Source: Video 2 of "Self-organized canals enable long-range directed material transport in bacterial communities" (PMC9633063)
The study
The authors grow Pseudomonas aeruginosa colonies on soft agar and study fluid flow inside them. They call open, fluid-filled channels with a free upper surface, in which cells are carried along, "canals". In branching colonies of the strain used here, each branch hosts a single canal running along it. The authors test what role surface tension and surfactants play in the flow.

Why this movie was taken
It is a perturbation test. The strain is piliated PA14 flgK::Tn5 (no flagellar motility, type IV pili kept), grown 20 h at 30°C. An agar patch containing the surfactant Tween 20 (50 mg/mL) was placed about 1 cm in front of a branch, to impose a surface tension gradient directed toward the colony centre. Single panel, 4x phase contrast, greyscale, no fluorescent marker. The clock shows mm:ss since the patch was placed, from 00:25 to 59:25; distinct frames are about 10 s apart (inferred from the file). Scale bar 1 mm.

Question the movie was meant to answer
Does the imposed gradient affect fluid flow in the canal, or the canal or the branch itself, and if so how and when?

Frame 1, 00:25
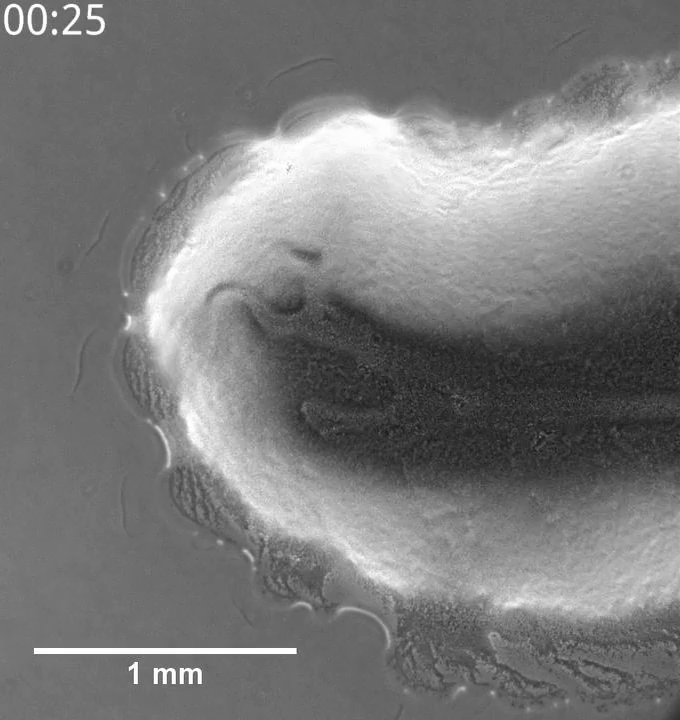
This is the tip of one branch of a *Pseudomonas aeruginosa* colony, a dense mound of cells in a shared liquid film on soft agar. These cells cannot swim with flagella but keep type IV pili, so long-range transport would have to come mainly from moving fluid. *P. aeruginosa* is known to secrete rhamnolipids, surfactants that lower surface tension; expression of the enzymes that make them falls from swarm centre to front (PMC10540860). If rhamnolipids are richer in the colony than ahead of it, surface tension rises outward and the liquid surface is pulled toward the tip (Marangoni flow), carrying cells along the canal. Tween 20 ahead of the tip should lower tension there and oppose that pull.

At 25 s the branch is still broad and rounded. The canal is probably the forked, finely grained, paler track within the dark core: a trunk from the colony side opens into a wider fork with two arms, one ending in small folds under the bank. The dark core itself need not be channel, because a thick, curved mound also bends light. Around the thick banks lies a thin, patchy fringe of cells, with smooth bright arcs that are probably liquid edges. The canal appears open and the branch intact, but one still cannot show flow or its direction, and Tween may already be spreading, so this is only an early reference.

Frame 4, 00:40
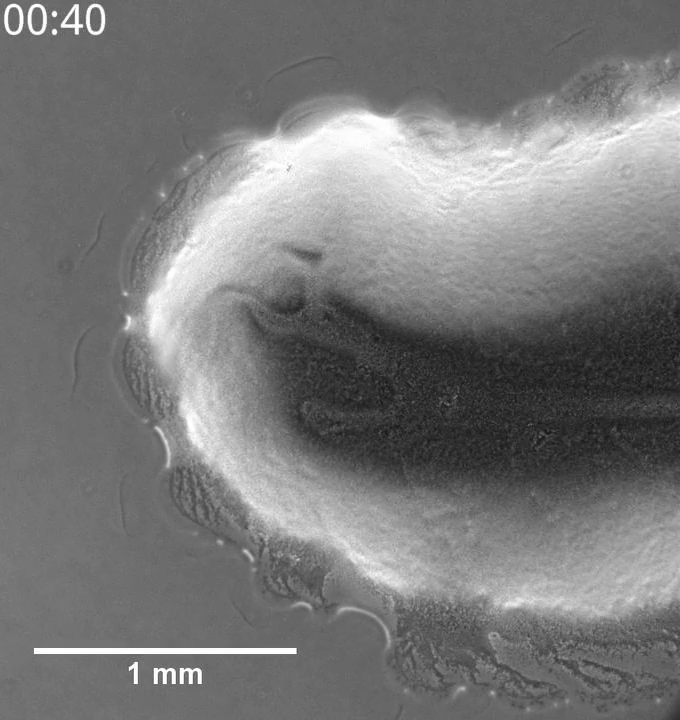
The canal is open and still carries material toward the tip 40 s after the patch was placed. One small clump, probably aggregated cells, has crept about 50 µm tipward through the wide fork in 15 s, roughly 3 µm/s, while a second clump just outside the trunk has stayed put. That difference rules out stage drift and suggests that the first is carried by fluid while the second is fixed in the bed beside the channel. The fine grain inside the fork and arms also changes from frame to frame, and the curved fold at the end of the upper arm flattened, so material there is being rearranged.

The clump's motion gives no sign that the imposed gradient has reversed transport here. It is only a lower limit on the flow: the channel widens at the fork, where liquid should slow, and a clump near the bottom would lag behind the surface. The banks, fringe and branch front have not moved, so Tween probably has not yet had a strong effect here.

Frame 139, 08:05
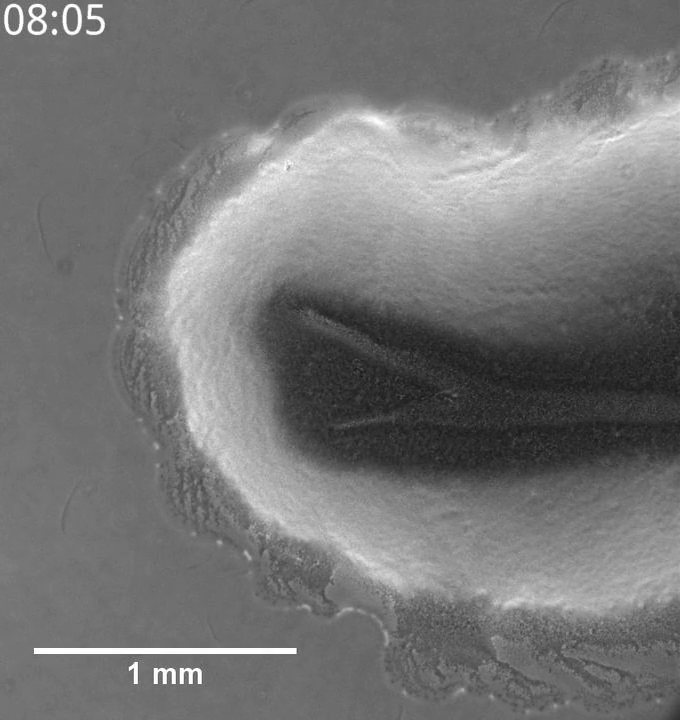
The canal still drives cells toward the tip while its outermost ends are being lost. A large clump enters the trunk at about 1:50, is swept tipward at roughly 40 µm/s, slows to some 10 µm/s as the channel opens into the fork, lodges there by 2:20, creeps a further 80 µm or so by 4:00 and then settles. Another passes at 5:25-5:45, starting near 50 µm/s. So the imposed gradient has not reversed or visibly slowed the flow; the trunk even widens, from about 0.08 to 0.11 mm.

The upper arm's end nevertheless falls back by 0.2-0.3 mm and loses its side twigs, and the lower arm shortens by about 0.1 mm and thins. Both are dead ends, where slow liquid probably drops its cells. The outer shoulder of the bank flattens within the first few minutes and its edge draws back by about 80 µm, mostly after 4 min, while the thin fringe creeps outward and its liquid rims fade. A clump in the bank stays fixed, which argues against drift. Tween has probably reached the rim, wetting it while tension pulls surface liquid inward.

A thin curved front also sweeps tipward along one flank at about 6 µm/s, so the bed beside the canal is active too.

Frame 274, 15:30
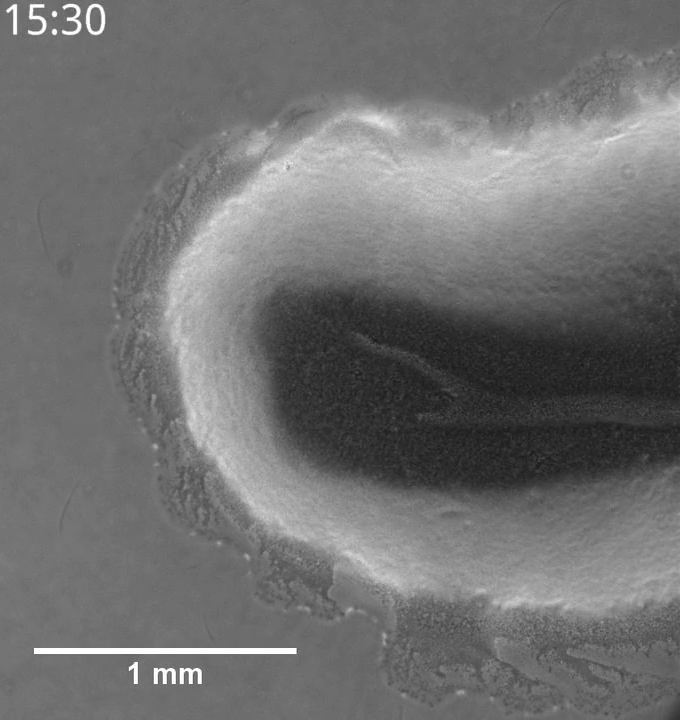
The canal's arms keep closing from their ends although the trunk still delivers cells to the fork. A bright particle runs tipward down the trunk at 11:25, covering the first stretch at about 45 µm/s, slows steadily, and by 12:00 merely creeps beside the clump lodged at the fork. Flow is therefore still tipward and about as fast as at 2 min, with no sign of reversal. The lower arm shortens by about 0.3 mm and the upper by about 0.2 mm, and the upper also narrows and becomes wavy, while the clump at the fork stays in place. The channel is being filled, not carried off, probably because cells delivered into slow, dead-end arms are not cleared.

A thin curved front sweeps tipward along the upper flank between about 9 and 12:30, and the trunk's upper margin steps inward as it passes, leaving the trunk slightly narrower. The front may mark bed cells or film encroaching on the channel.

The bank's leading edge, which drew back earlier, is now almost still, so canal loss is not simply the tip being dragged inward. The fringe's liquid rims fade further, consistent with continued wetting by Tween, and the dark core broadens slightly. Spontaneous remodelling could look similar.

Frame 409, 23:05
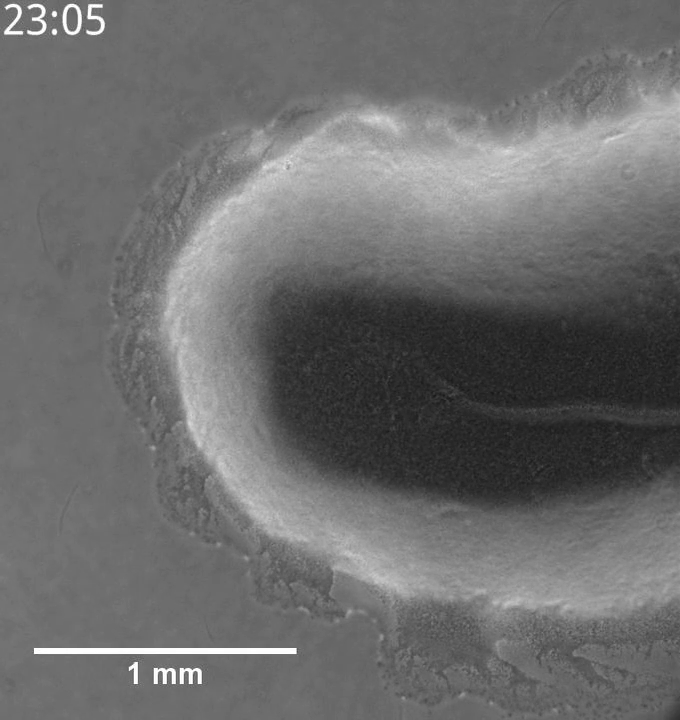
The canal now fails along its whole visible length, yet what remains still flows toward the tip. Particles run tipward down the trunk at about 16:45 (roughly 30 µm/s, then slowing) and 19:20 (roughly 50 µm/s, then slowing), no slower than in the first minutes. Meanwhile the trunk narrows to about half its width, from about 0.1 mm to 0.05 mm. Unless it deepens, it carries less liquid even at similar speed, so supply or width, not only surface pull, may be failing.

The loss comes partly in steps. A curved front enters on the colony side and sweeps tipward at about 5 µm/s; the trunk's lower margin jumps inward near 16 min and its upper margin near 18:45 as parts of the front run alongside. The upper arm changes little at first, then loses most of its length after about 18 min, when the front reaches it, and fades to a faint stub. The lower arm is gone by about 20:40, leaving an unbranched channel. This suggests that cells or film moving with the front push into a channel no longer wide enough to clear them.

The clump at the fork stays put and the bank's leading edge barely moves, so the channel closes inside a stationary branch. Tween's opposing pull is a likely cause, but it is not shown directly.

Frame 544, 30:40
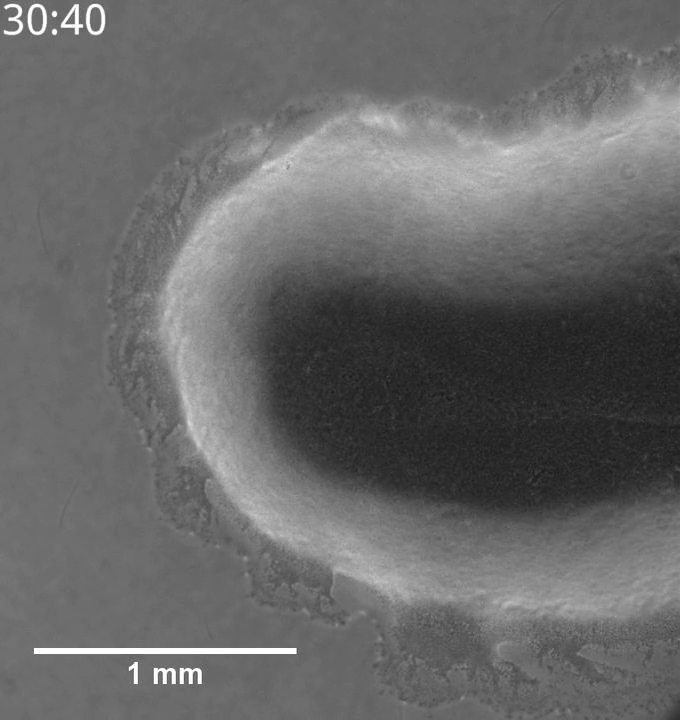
The canal is now almost gone from the visible branch, and it retreats while its contents still move. At about 23:30 a particle runs tipward down the narrow trunk at roughly 25 µm/s and slows toward its end, so there is still no reversal. The end holds near the fork until about 24:20, then falls back toward the colony centre by roughly 0.45 mm in under four minutes. The flickering, flowing part continues to shrink back until about 30:30, leaving a faint thread. Shortening and narrowing act together.

The collapse starts as another curved front sweeps tipward through the core, entering near 23 min and reaching the inner side of the bank by about 27:30, at some 5-6 µm/s. The trunk's margins step inward as it passes. Clumps at the old fork and beside the trunk stay fixed, so the bed is not being dragged along, and its grainy texture becomes continuous across the former channel, as expected if cells and liquid level the groove. A narrower canal resists flow more, which could explain the rapid loss. Tween probably lowers the tipward pull, but drainage could contribute, and a film too shallow to show contrast may remain.

The branch outlasts its canal: its bank creeps outward by at most some 15-20 µm.

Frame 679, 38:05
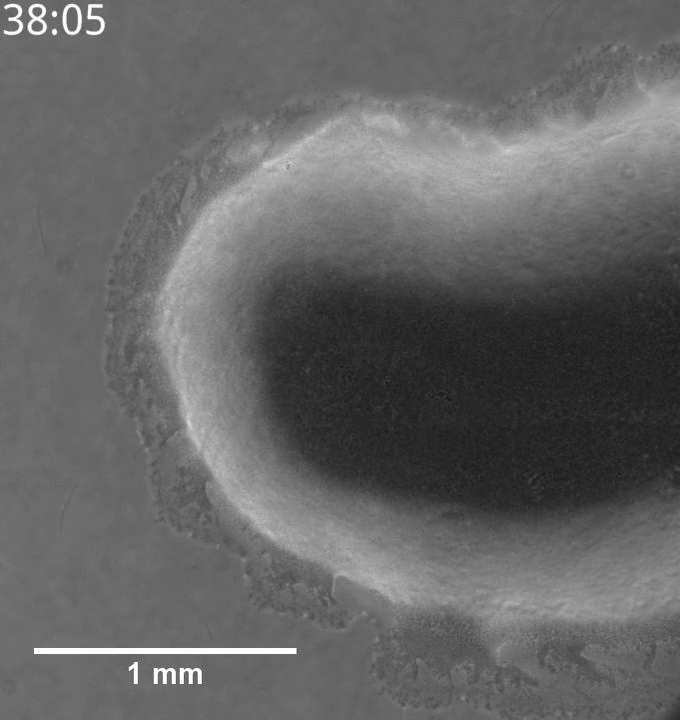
The canal's last visible thread is wiped out as another curved front crosses the core. The front enters from the colony side at about 31 min and travels tipward at some 5-6 µm/s; the bright thread vanishes as it passes, near 32 min on the colony side and about 33:20 nearer the old fork. Only a diffuse pale trace remains, and no clear channel is left at 38:05. When the front reaches the bank, around 35 min, the bank's inner slope changes shading in a crescent, so liquid or cells shift there.

Clumps in the core and bank keep their positions, so the front is not the whole bed sliding; it is probably a step in the thickness of liquid or loose surface cells, or a wave of cell activity passing through a fixed bed. It follows the previous front by about 8 min, continuing a regular series that began before the canal closed. The groove is thus levelled by something moving through the branch, and no longer cleared by flow, probably because Tween lowers the tipward pull. Very shallow flow could persist unseen.

The branch itself survives: its bank keeps its shape and creeps outward by about 15 µm, the thin fringe by about as much. Wetting by Tween, pilus-driven twitching or growth could explain that slow spread.

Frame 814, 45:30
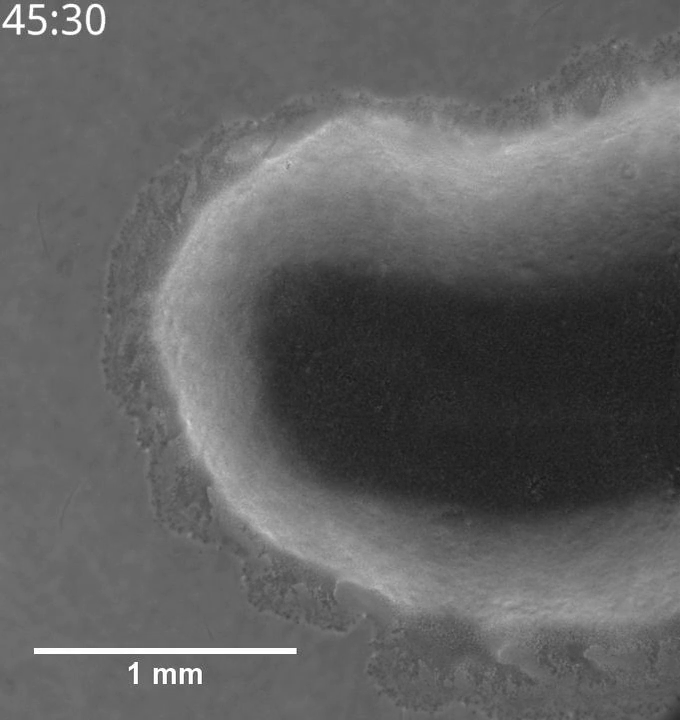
The branch stays without a visible canal, but its core is not quiet: another curved front crosses it from the colony side to the tip. It enters at about 38:30, travels tipward at roughly 5 µm/s as a scalloped line across the width of the core, and reaches the tipward corner and the inner side of the bank at 43-45 min, where the bank's shading shifts in a crescent. The faint edge at 44:20 is this front arriving. It follows the last by about 7 to 7.5 min, and a further one enters near 45:20, so the branch now shows a steady rhythm of tipward fronts.

Clumps in the core hold their positions while the front passes, so the bed is not being carried along. A thickness step in the surface film, or a wave of cell activity such as pilus-driven contraction, would fit; the movie does not separate them. No channel reopens behind the front, so the loss is lasting, as expected if Tween still weakens the tipward pull. The fronts run tipward all the same, so they are either insensitive to it or driven another way.

The bank's front creeps outward by roughly 15 µm and the fringe by about as much, which fits relaxation of the mound, wetting or growth.

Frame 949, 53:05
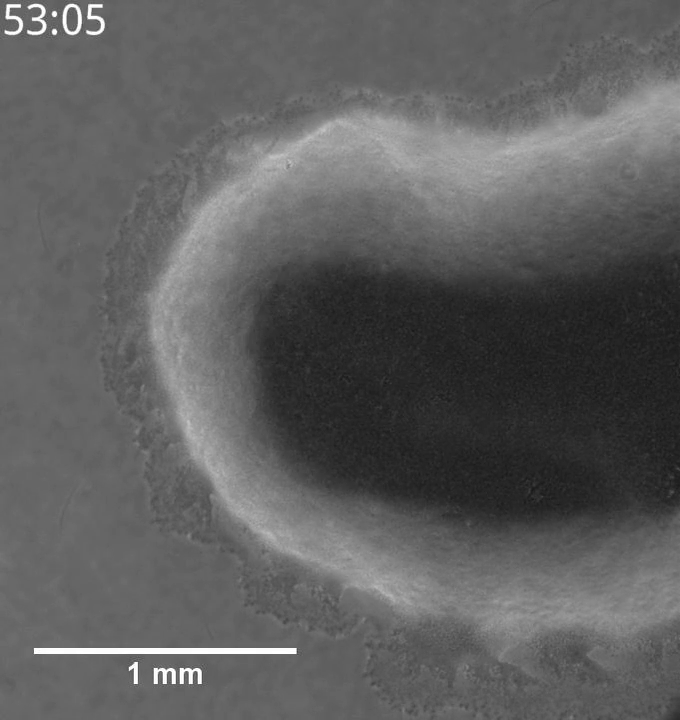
The branch still has no clear canal, and the next front in the series crosses its core toward the tip. It enters on the colony side at about 45:20, lies inside the core, bowed tipward, at 50:40, and reaches the inner side of the bank by 52-53 min, averaging some 3.6 µm/s. Clumps deep in the core hold still as it passes, so it is probably a step in the thickness of liquid or loose cells, or a wave of activity, moving through a fixed bed. A crescent of changed shading on the bank's inner slope follows its arrival.

The front trails its predecessor by about 7 min, as the earlier ones did, but moves more slowly than the 5-6 µm/s seen while the canal was closing. The rhythm therefore does not need an open canal. It could be a relaxation cycle in which liquid or tension builds up and is released, or a pilus-driven wave; both are guesses. Whether net transport accompanies it cannot be read here, because nothing is seen carried along. A diffuse paler zone in the core is too vague to call a new canal.

The bank's front creeps outward by another 15-20 µm, slightly more than the fringe, consistent with continued relaxation or growth.

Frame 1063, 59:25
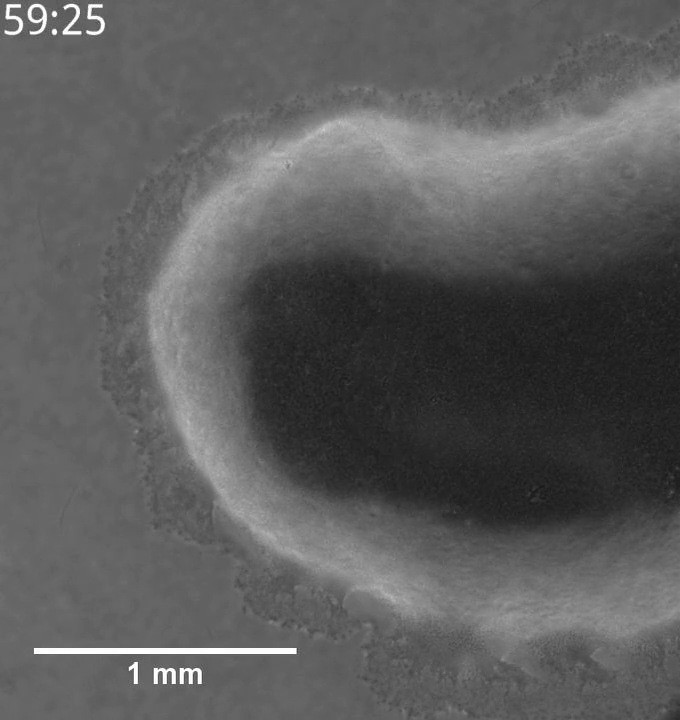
The branch ends the hour still without a clear canal, while fronts keep crossing its core and its mound slowly redistributes. Another scalloped front enters on the colony side near 54 min and moves tipward at about 3.8 µm/s, close to the last one's speed and some 8 min behind it; it is approaching the tip end of the core as the movie stops. Clumps in the core and bank stay in place as it passes, so no bulk sliding of the bed is needed.

The dark core gains some 40-50 µm toward the tip and about 30 µm along the lower flank, but the bank's outer front advances only about 10 µm and the fringe hardly at all. The bank's inner slope is therefore being taken over by the core, probably as cells and liquid level across the mound, perhaps helped by what each front delivers. The paler zone in the core stays diffuse, giving no firm sign that channel transport has recovered.

Overall, the canal is lost while the branch survives and its rhythmic fronts persist. That fits an opposing surface tension gradient removing the conditions that keep a canal open, but flow stayed tipward as far as it could be followed. Without an untreated branch in the same setup, this movie alone cannot prove the cause.

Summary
A *P. aeruginosa* branch can carry cells along a liquid canal without swimming. Secreted rhamnolipids probably lower surface tension in the colony, so the liquid surface is pulled toward the tip, and Tween 20 placed ahead should oppose that pull. The forked canal was open at the start and carried clumps tipward: at about 1:50-2:20 one was swept down the trunk at roughly 40 µm/s, slowed and lodged at the fork. Particles still ran tipward, starting at roughly 30-50 µm/s, at 5:25, 11:25, 16:45 and 19:20, and at about 25 µm/s near 23:30. Meanwhile the dead-end arms shortened from the first minutes, the bank's edge drew back about 80 µm by 8-10 min, and the trunk first widened to about 0.11 mm, then halved to 0.05 mm by 23:05. Its end retreated about 0.45 mm between 24:20 and 28:05, and the last bright thread was erased at 32-33:20. Curved fronts crossed the branch tipward about every 7-8 min throughout, and several steps of narrowing came as they passed. Clumps in the bed stayed fixed, so cells and liquid probably levelled the groove. The branch survived: its bank crept back to about its starting position by 59:25, without a clear canal reopening.

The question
The movie answers this partly. For the canal the result is clear: its arms shorten from the start, its trunk narrows from about 10 min, and it is nearly gone at 30:40 and absent from 38:05 to 59:25. The branch tip changes less: its bank retreats briefly, then slowly recovers, and its mound levels. For flow, direction is resolved: every particle that could be followed, up to about 24 min, moved tipward, so no reversal was seen, and speed in the trunk had not clearly fallen by 19 min. A narrowing trunk at similar speed probably carried less liquid, but depth is unknown. After the canal is lost nothing traces the flow. An untreated branch of the same strain, filmed separately in this study, advanced about 2.3 mm/h at 18-19 h and kept its canal open beyond 21 h, so closure within half an hour is not the usual course. This branch was already not advancing in the first two minutes, however. Attributing the loss to the surface tension gradient still needs a matched untreated branch and a surfactant-free patch. Other effects of a surfactant also matter: Triton X-100 mixed into swarm agar enhanced spreading of flagellated swarms (PMC10540860).

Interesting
1. Thin curved fronts swept tipward through the branch with a period of about 7-8 min, from the first minutes to the end, at 4-8 µm/s early and just under 4 µm/s late, over a bed that did not move. They began while the canal was open, and similar thin edges appear in the separate untreated branch, so Tween probably did not create them. I am sure of the rhythm, unsure of the cause: a film-thickness wave or pilus-driven activity are both guesses. Height profiling, surface and deep tracer beads, and a *pilA* mutant would separate these.

2. The canal closed partly in steps as fronts passed, and its last thread vanished under one. Fronts may push cells into a channel that flow can clear only above some width, below which narrowing and slowing reinforce each other. The coincidence is clear, the threshold a guess. Graded Tween doses, and removing the patch at different widths, would test for one and for reversibility.

3. The thin fringe lost its smooth liquid rims, became more evenly granular and crept outward by roughly 80 µm, even while the bank retreated. Wetting, twitching or growth could explain this. I am confident that the two zones separate, but not why. Comparing a *pilA* mutant, with and without Tween, and tracking single fringe cells would help.

